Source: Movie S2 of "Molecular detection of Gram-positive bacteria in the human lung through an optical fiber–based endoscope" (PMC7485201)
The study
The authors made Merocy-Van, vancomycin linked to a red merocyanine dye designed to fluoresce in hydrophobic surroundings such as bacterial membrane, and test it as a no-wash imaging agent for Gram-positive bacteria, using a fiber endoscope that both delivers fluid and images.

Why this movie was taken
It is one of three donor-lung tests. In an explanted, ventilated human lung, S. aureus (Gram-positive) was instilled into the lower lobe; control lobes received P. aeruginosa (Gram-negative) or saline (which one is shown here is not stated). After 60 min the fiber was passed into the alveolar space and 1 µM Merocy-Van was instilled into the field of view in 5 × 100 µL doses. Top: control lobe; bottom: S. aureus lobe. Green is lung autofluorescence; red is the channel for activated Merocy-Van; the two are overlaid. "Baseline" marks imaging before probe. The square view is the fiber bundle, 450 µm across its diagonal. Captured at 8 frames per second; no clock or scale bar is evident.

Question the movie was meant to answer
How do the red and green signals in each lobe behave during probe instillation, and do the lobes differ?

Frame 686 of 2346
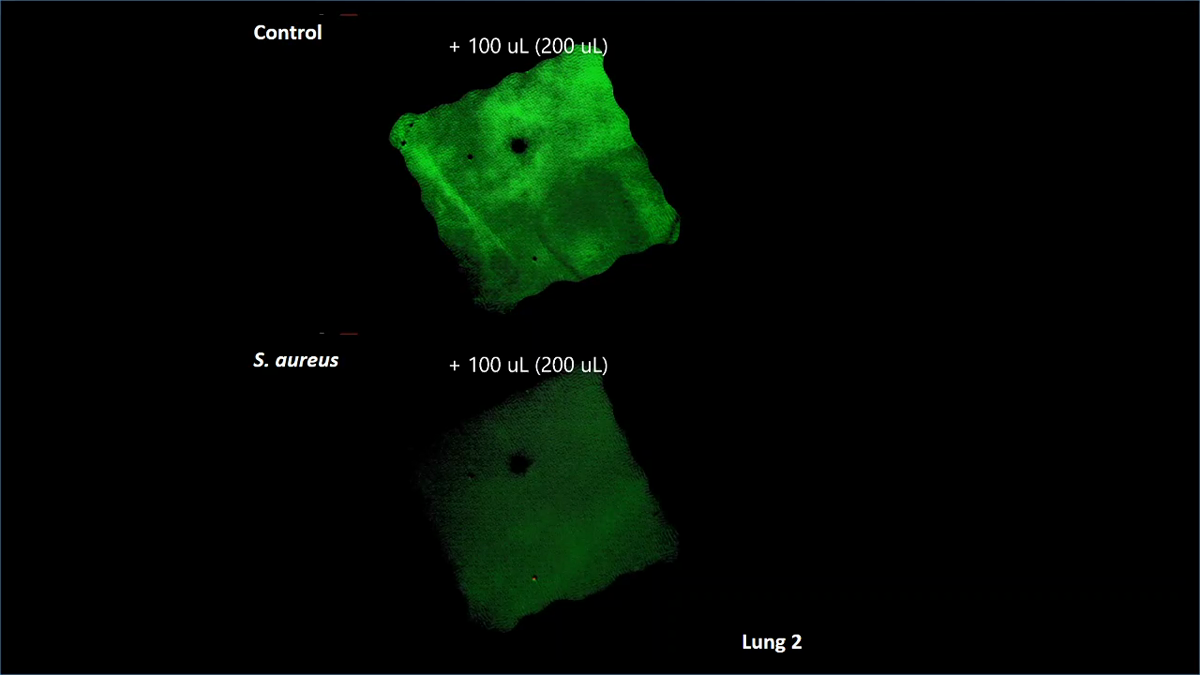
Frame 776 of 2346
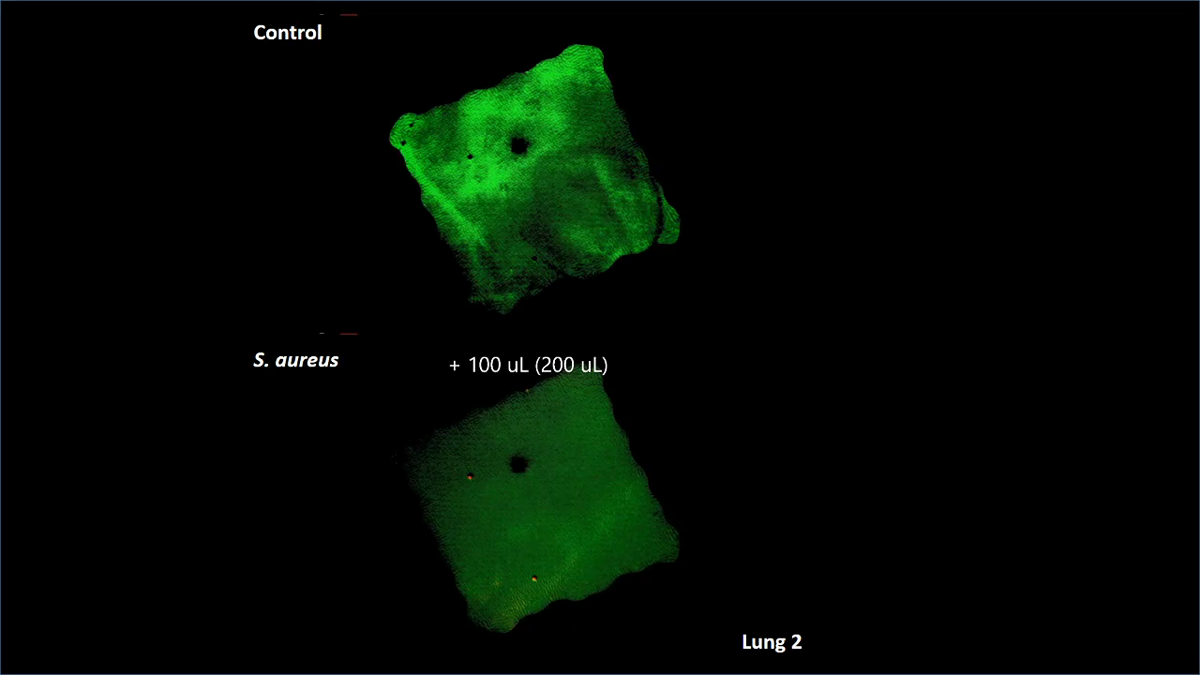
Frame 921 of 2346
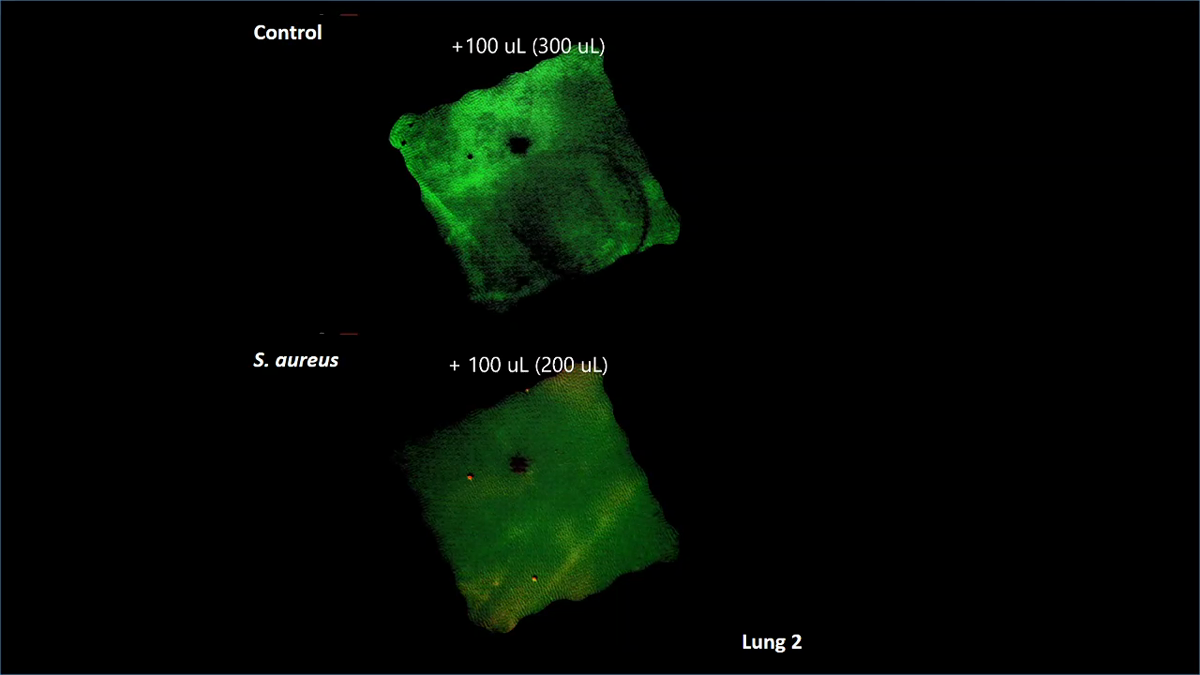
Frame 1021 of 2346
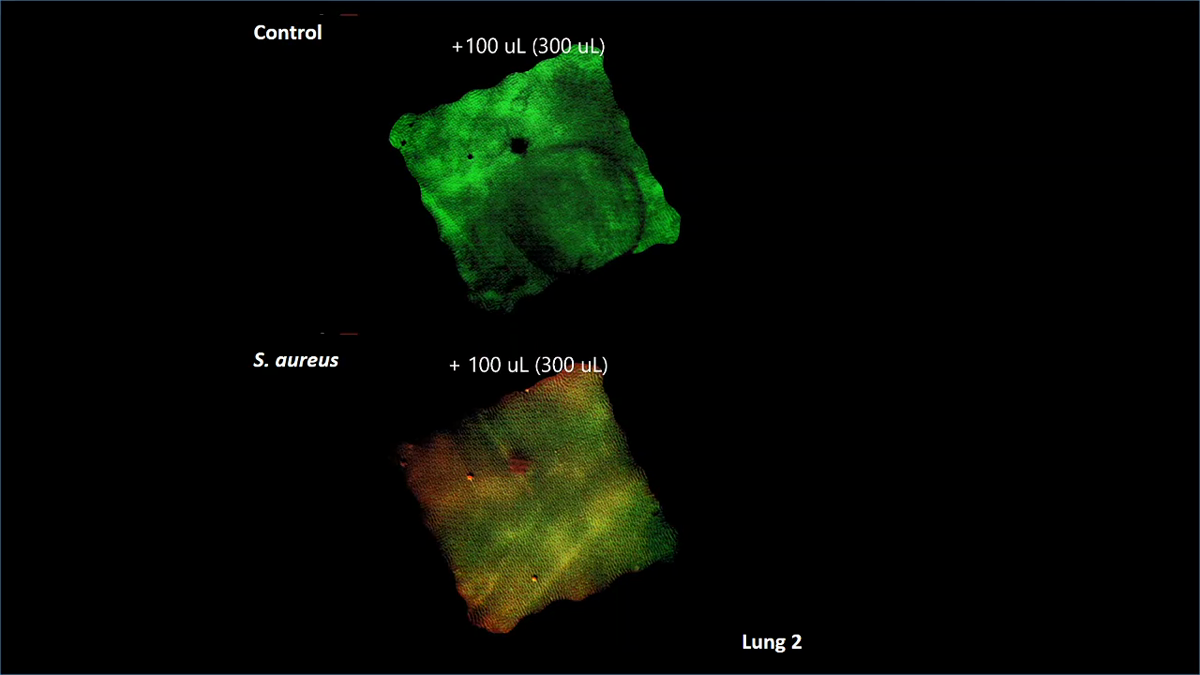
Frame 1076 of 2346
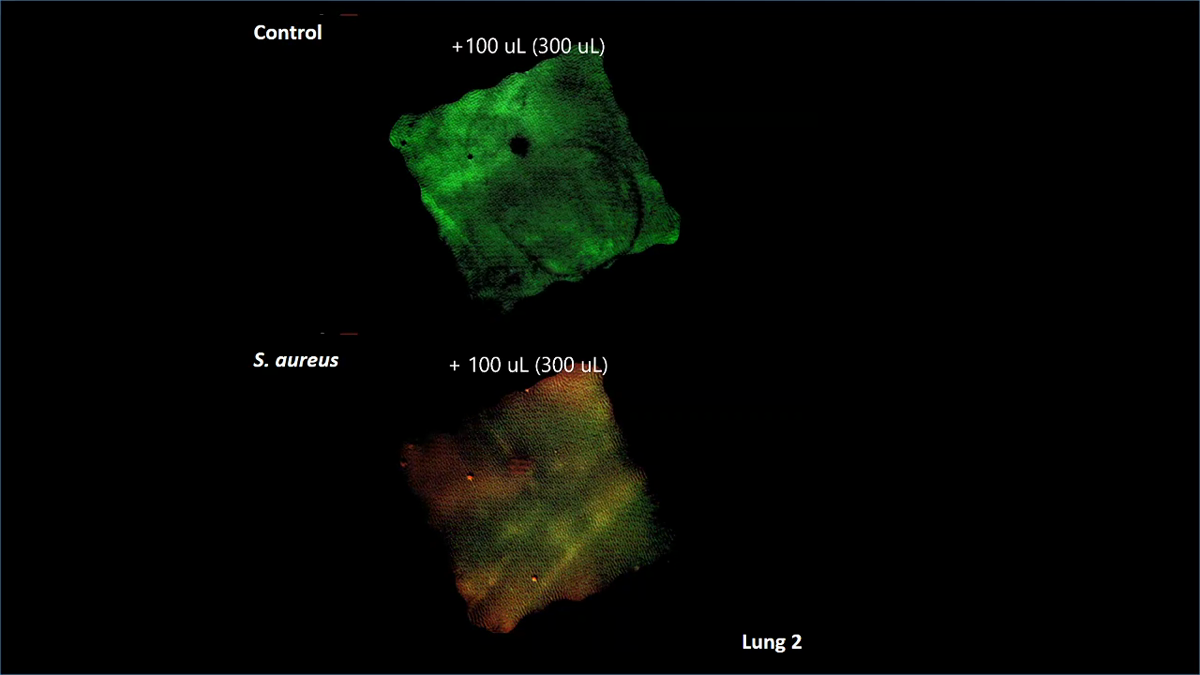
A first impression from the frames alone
Probe signal appears in fibre defects in the S. aureus lobe but not in the control. Seen: pinpoints of probe-channel signal sit at the edges of small fixed defects from about frames 686-776, before the tissue is clearly labelled. By frames 921-988 the large defect, still dark for autofluorescence, fills with probe signal and stays filled to the end. The matching defect in the control stays black through all five dose labels while its recording runs. Known: a defect should not transmit a normal tissue image, so this signal is probably not imaged wall. Inference: dye, labelled bacteria or labelled debris may lie on the fibre face, or scattered light may be filling the defect. Simple sticking of a hydrophobic dye to the fibre should also have occurred in the control, given equal doses and the same settings. Its absence there points to bacteria-dependent material on the fibre, or to stray light that scales with total probe signal. The defect offers a background measure taken at the same moment as the tissue signal.

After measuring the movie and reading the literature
Red light in fibre flaws is likely processing
Red signal does appear in flawed spots of the camera view in the infected lobe of one lung, but the large spot brightens in step with its surroundings and behaves differently in the other two lungs, even glowing red before any dye in one uninfected lobe, so it is most likely an imaging or calibration effect, while the cause of two tiny early spots stays unproven.

No raw counts, calibration images or clean-saline view of the withdrawn fibre exist here, so the cause of this signal is inferred. What is seen is clear. In the Lung 2 S. aureus lobe, two pinpoints and one large flaw show red probe-channel signal; their three control matches do not show a clear probe-linked rise.

The large flaw is best read as an imaging residual. It stays near zero until about frame 860, reaches 9-10 counts by 921, and jumps to 53 at frame 945, at a cut where the whole face jumps from 17 to 53 and the texture changes. Afterwards it holds 1.18 times its surround (r=0.985), changes at zero lag and keeps a fixed inner pattern. The control face has only 10-18 counts of red, so its flaw had little to transmit, and its blackness says little about bacteria.

The other lungs give no consistent link with bacteria. Over six panels, the large site in the three S. aureus lobes is filled (Lung 2), brighter than its surround in both colours (Lung 1), or black in a red field of 252 counts (Lung 3). In the three controls it is black, invisible, or red at frame 1 before any probe. One second flaw in the Lung 3 S. aureus lobe does fill, in step with its surround. In the one rotated panel the large flaw lies nearer its usual image place (10 px) than where a fibre-fixed flaw would go (42 px), hinting at the proximal optics; a different bundle is not excluded.

The pinpoints are less settled. Both lead their surround by over 200 frames, and both sit on dark/bright flaws present in green before probe. A mis-set calibration pixel crossing the display floor early would do this. But the evidence is mixed: other bright green spots do not lead in red, the two pinpoints do not fluctuate together (r=0.11), and saturation blocked a gain test. Neither small flaw leads in Lung 1; Lung 3 could not test it. Material stuck to the fibre remains possible for these two spots.

Methods describe subtraction, core normalisation and enhancement. Fig. 3g shows similar flaws and a red dot, without comment; S5/S6 images could not be opened. The nearest opened paper, PMC6485003, describes per-channel core normalisation and cores lost in one channel.

The flaw is not a dependable background measure, since its behaviour changes between recordings.

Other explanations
1. Scattered light or cross-core leakage alone, filling the large defect in proportion to red. FOR: r=0.985, zero lag, extra weight on whole-face red; 1 second defect in Lung 3 fills in step. AGAINST: ratio above 1 suggests added gain; the Lung 3 large defect stays at 0-8 in a 252 field. About 14% for the large defect.

2. Dye, labelled bacteria or debris on the fibre face. FOR: 2 of 2 pinpoints lead visible tissue red by over 200 frames; 2 of 2 control matches do not rise; their independent fluctuations (0.11) and the failure of green gain to predict the lead fit local material. AGAINST: both are pre-existing flaws; 0 of 2 lead in Lung 1; the Lung 3 control site is red before probe, though that is another flaw; device cleaned with 8% H2O2 between lobes. About 20% for the pinpoints, of which bacteria-dependent material is a part; 3% for the large defect.

3. Video compression or display interpolation alone. FOR: control red weakly tracks green (slope 0.08-0.29). AGAINST: a defect of about 9-10 px radius (area 237-339 px) filled at 1.18 times its ring is too large and strong. Under 5%.

4. Different calibration per recording: part of the best explanation; not shown directly.

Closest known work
PMC6485003 (opened), the nearest: widefield fibre endomicroscopy of ex vivo human lung, brightfield and background images taken before each session, cores normalised per wavelength channel, cores that transmit poorly missed in one channel or the other. Same: colour-dependent core flaws and calibration are known matters. Differs: another instrument and target, and no time course of a flaw filling with probe colour. PMC7485201 (opened; source): same data, flaws visible in Fig. 3g but not discussed. PMC6363193 (not opened, abstract only): dual-colour lifetime endomicroscopy of labelled bacteria. What is left as new is only the description of this residual in these movies; no paper found on bacteria-dependent signal in fibre defects.

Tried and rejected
Pixel fits of pinpoint red against surround after 945: uninformative through saturation. Green gain before probe as predictor of red lead: not supported. Common fluctuation of the two pinpoints: not found, r=0.11. Fibre-fixed or image-fixed small flaws in Lung 3 control: absent at the image-fixed places (minimum ratio 0.91 and 0.81), and none detected at the fibre-fixed places. Lung 3 onset comparison: blocked by a cut. Opening S5/S6 pictures: failed twice. First script failed on array size and was rerun. Corrected from the first draft: defect radius is about 9-10 px, not 13.

